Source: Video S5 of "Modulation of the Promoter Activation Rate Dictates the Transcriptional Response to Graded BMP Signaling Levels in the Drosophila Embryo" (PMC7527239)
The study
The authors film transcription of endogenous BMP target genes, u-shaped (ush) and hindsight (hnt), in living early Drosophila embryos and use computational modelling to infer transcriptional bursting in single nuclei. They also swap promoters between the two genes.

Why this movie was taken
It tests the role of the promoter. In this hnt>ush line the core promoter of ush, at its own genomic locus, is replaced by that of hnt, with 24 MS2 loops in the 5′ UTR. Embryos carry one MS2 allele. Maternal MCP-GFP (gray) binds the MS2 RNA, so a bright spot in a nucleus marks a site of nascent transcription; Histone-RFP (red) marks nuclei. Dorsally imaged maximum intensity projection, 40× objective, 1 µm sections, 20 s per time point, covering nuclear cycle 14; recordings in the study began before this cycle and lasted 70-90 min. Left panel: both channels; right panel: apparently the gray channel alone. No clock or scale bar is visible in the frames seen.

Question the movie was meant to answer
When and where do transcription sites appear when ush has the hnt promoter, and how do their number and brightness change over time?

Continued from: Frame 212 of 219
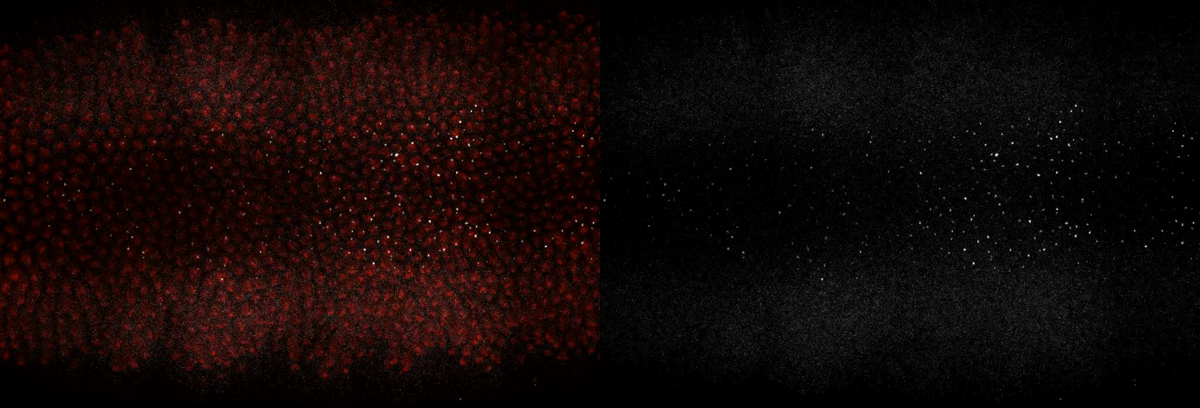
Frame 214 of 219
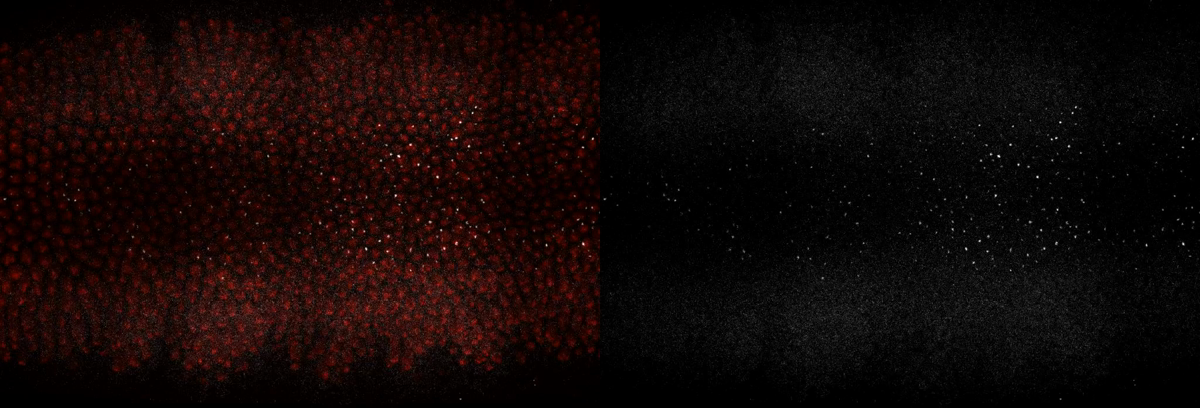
The dorsal nuclei continue the slow shutdown of tagged *ush*, with no clear net loss of active sites in 40 s. Most strong MCP-GFP sites in the denser group persist, including the bright cluster near one border, and the early-declining end keeps its sparse, weak sites. Persistence is expected over so short a time: polymerases already on the gene probably need minutes to finish, and their transcripts carry the 5′ MS2 loops until release, so even an allele that had stopped initiating would not go dark at once. Some weaker sites change brightness individually, but too little to separate bursts from noise or movement in depth.

The flank MCP-GFP haze drops and recovers within these 40 s, as does the background outside the embryo, so this is an imaging fluctuation rather than a change in the tissue. Histone-RFP shows the nuclear rows and notched lateral outlines almost unchanged, so no new gastrulation movement is evident.

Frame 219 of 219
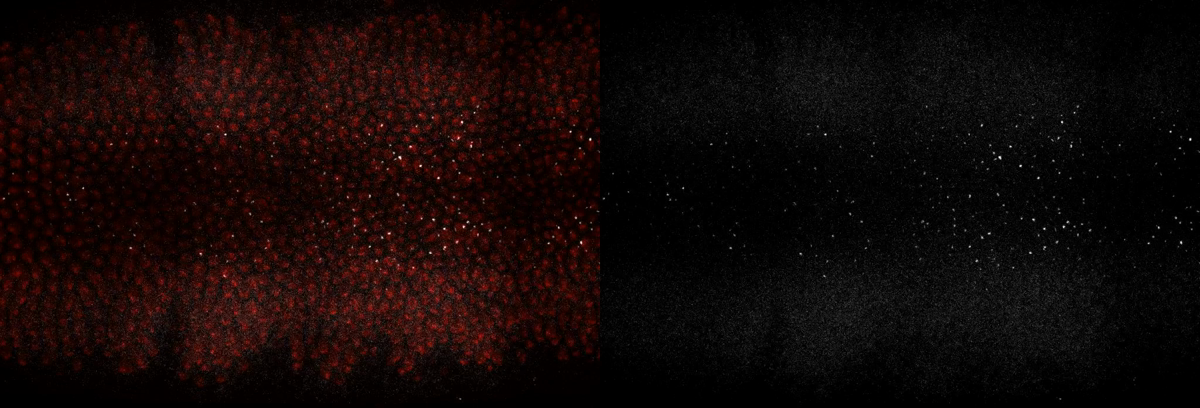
Tagged *ush* ends the movie still transcribing in a minority of dorsal nuclei, with detectable sites down about a tenth, to roughly 180, over these last 100 s. The denser group keeps most of its strong MCP-GFP sites, and the early-declining end keeps scattered weak ones. Next to the flank near that end, one border site brightens within 20 to 40 s, stays bright for about a minute and then dims, so occasional nuclei probably still load new polymerases during the shutdown.

The facing clefts on the two flanks deepen. Their paired, lateral start fits the cephalic furrow (PMC12527948), and similar clefts in this study's wild-type *ush* embryo open further, though complete infolding is not reached here.

Over about 73 minutes, *ush* with the *hnt* promoter started near 30 minutes, filled a dorsal band nucleus by nucleus over the next 20 or so, then declined unevenly along it. In that wild-type embryo, at the same stated frame interval, scattered sites appear sooner, about 24 minutes after telophase against 30 here, but its clefts also open sooner, at roughly 50 minutes against 67. Onset therefore falls at a similar fraction of the way to gastrulation in both, and one embryo each cannot show a promoter delay. The promoter supports a strong, dorsally restricted response; its effect on width or bursting needs measured replicates.

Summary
In the dorsal embryo, BMP signalling through phospho-Mad activates *ush*, here driven at its own locus by the *hnt* core promoter. MCP-GFP reports nascent RNA at one allele per nucleus; BMP itself is not imaged.

The nuclei finish the preceding mitosis in the first 1-2 minutes, then round up and swell, mostly by about 7 minutes. They stay in interphase without detectable transcription until roughly 30 minutes, although Histone-RFP shows chromatin gathering into brighter patches by about 26. *ush* then switches on in scattered dorsal nuclei: one or two sites near 30 minutes, about 70 by 35 and about 360 by 44. Neighbours fill in individually, probably as phospho-Mad makes activation more likely, and active sites brighten as polymerases accumulate. The count peaks near 450 at about 53-56 minutes, when some nine in ten nuclei in most of the band's core carry a site. By then sites are already weakening at the end that led; that end has clearly declined by 63 minutes and most of the band by 70, as nuclei crowd together and paired flank clefts, probably the cephalic furrow, appear. A minority of nuclei remain active at 73 minutes.

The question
Sites first appear about 30 minutes into the movie, within a dorsal band and densest toward one end (frame 106 shows them at 35 minutes). Their number rises steeply until about 44 minutes (frame 134) and approaches a plateau near 54 (frame 162), while many sites brighten; the outer flanks stay almost silent. Number and brightness then fall unevenly (frames 189 and 219), with strong sites lasting longest toward the other end, many near the border.

The movie answers when and where clearly, and changes in number well. Brightness is less secure: the whole MCP-GFP channel steps up by about 30% near 39 minutes and drifts afterwards. In the study's wild-type *ush* embryo, sites appear about 24 minutes after telophase rather than 30, but flank clefts also come sooner (roughly 50 against 67 minutes), so the later onset may reflect slower development. One embryo each cannot show what the promoter changed.

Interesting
1. The end of the band that activates first also declines first, although Histone-RFP there stays nearly constant until 63 minutes. It adjoins the paired clefts, so it is probably toward the head. In the wild-type embryo the corresponding end also leads activation, but all regions fall to half their peak number within about 5 minutes of one another; its field reaches less far beyond the clefts, so the same nuclei may not be compared. Anterior-posterior inputs may limit how long *ush* stays active. I am fairly confident of the pattern here, but not of its cause. Aligning replicates by the cephalic furrow and comparing phospho-Mad staining at matched stages would test it.

2. Strong sites persist near the border while the midline thins (frame 219). BMP signalling narrows toward the midline before gastrulation in other work (PMC11381920), so falling BMP alone should empty the border first. High BMP may induce a repressor at the midline, or midline nuclei may leave the imaged depth. My confidence is low, since Histone-RFP also dims there by about a third after 63 minutes. Deeper stacks, normalised to Histone-RFP, and wild-type *ush* replicates would help.

3. Chromatin patches form before *ush* switches on, on the flanks as well as dorsally. They are probably chromocentres: pericentromeric heterochromatin gathers apically by genome activation (PMC8116211). Because silent flank nuclei have them too, they cannot be sufficient for activation. I am moderately sure of their identity. Imaging tagged HP1 with MS2 would test it, and delaying heterochromatin formation would show whether onset shifts.

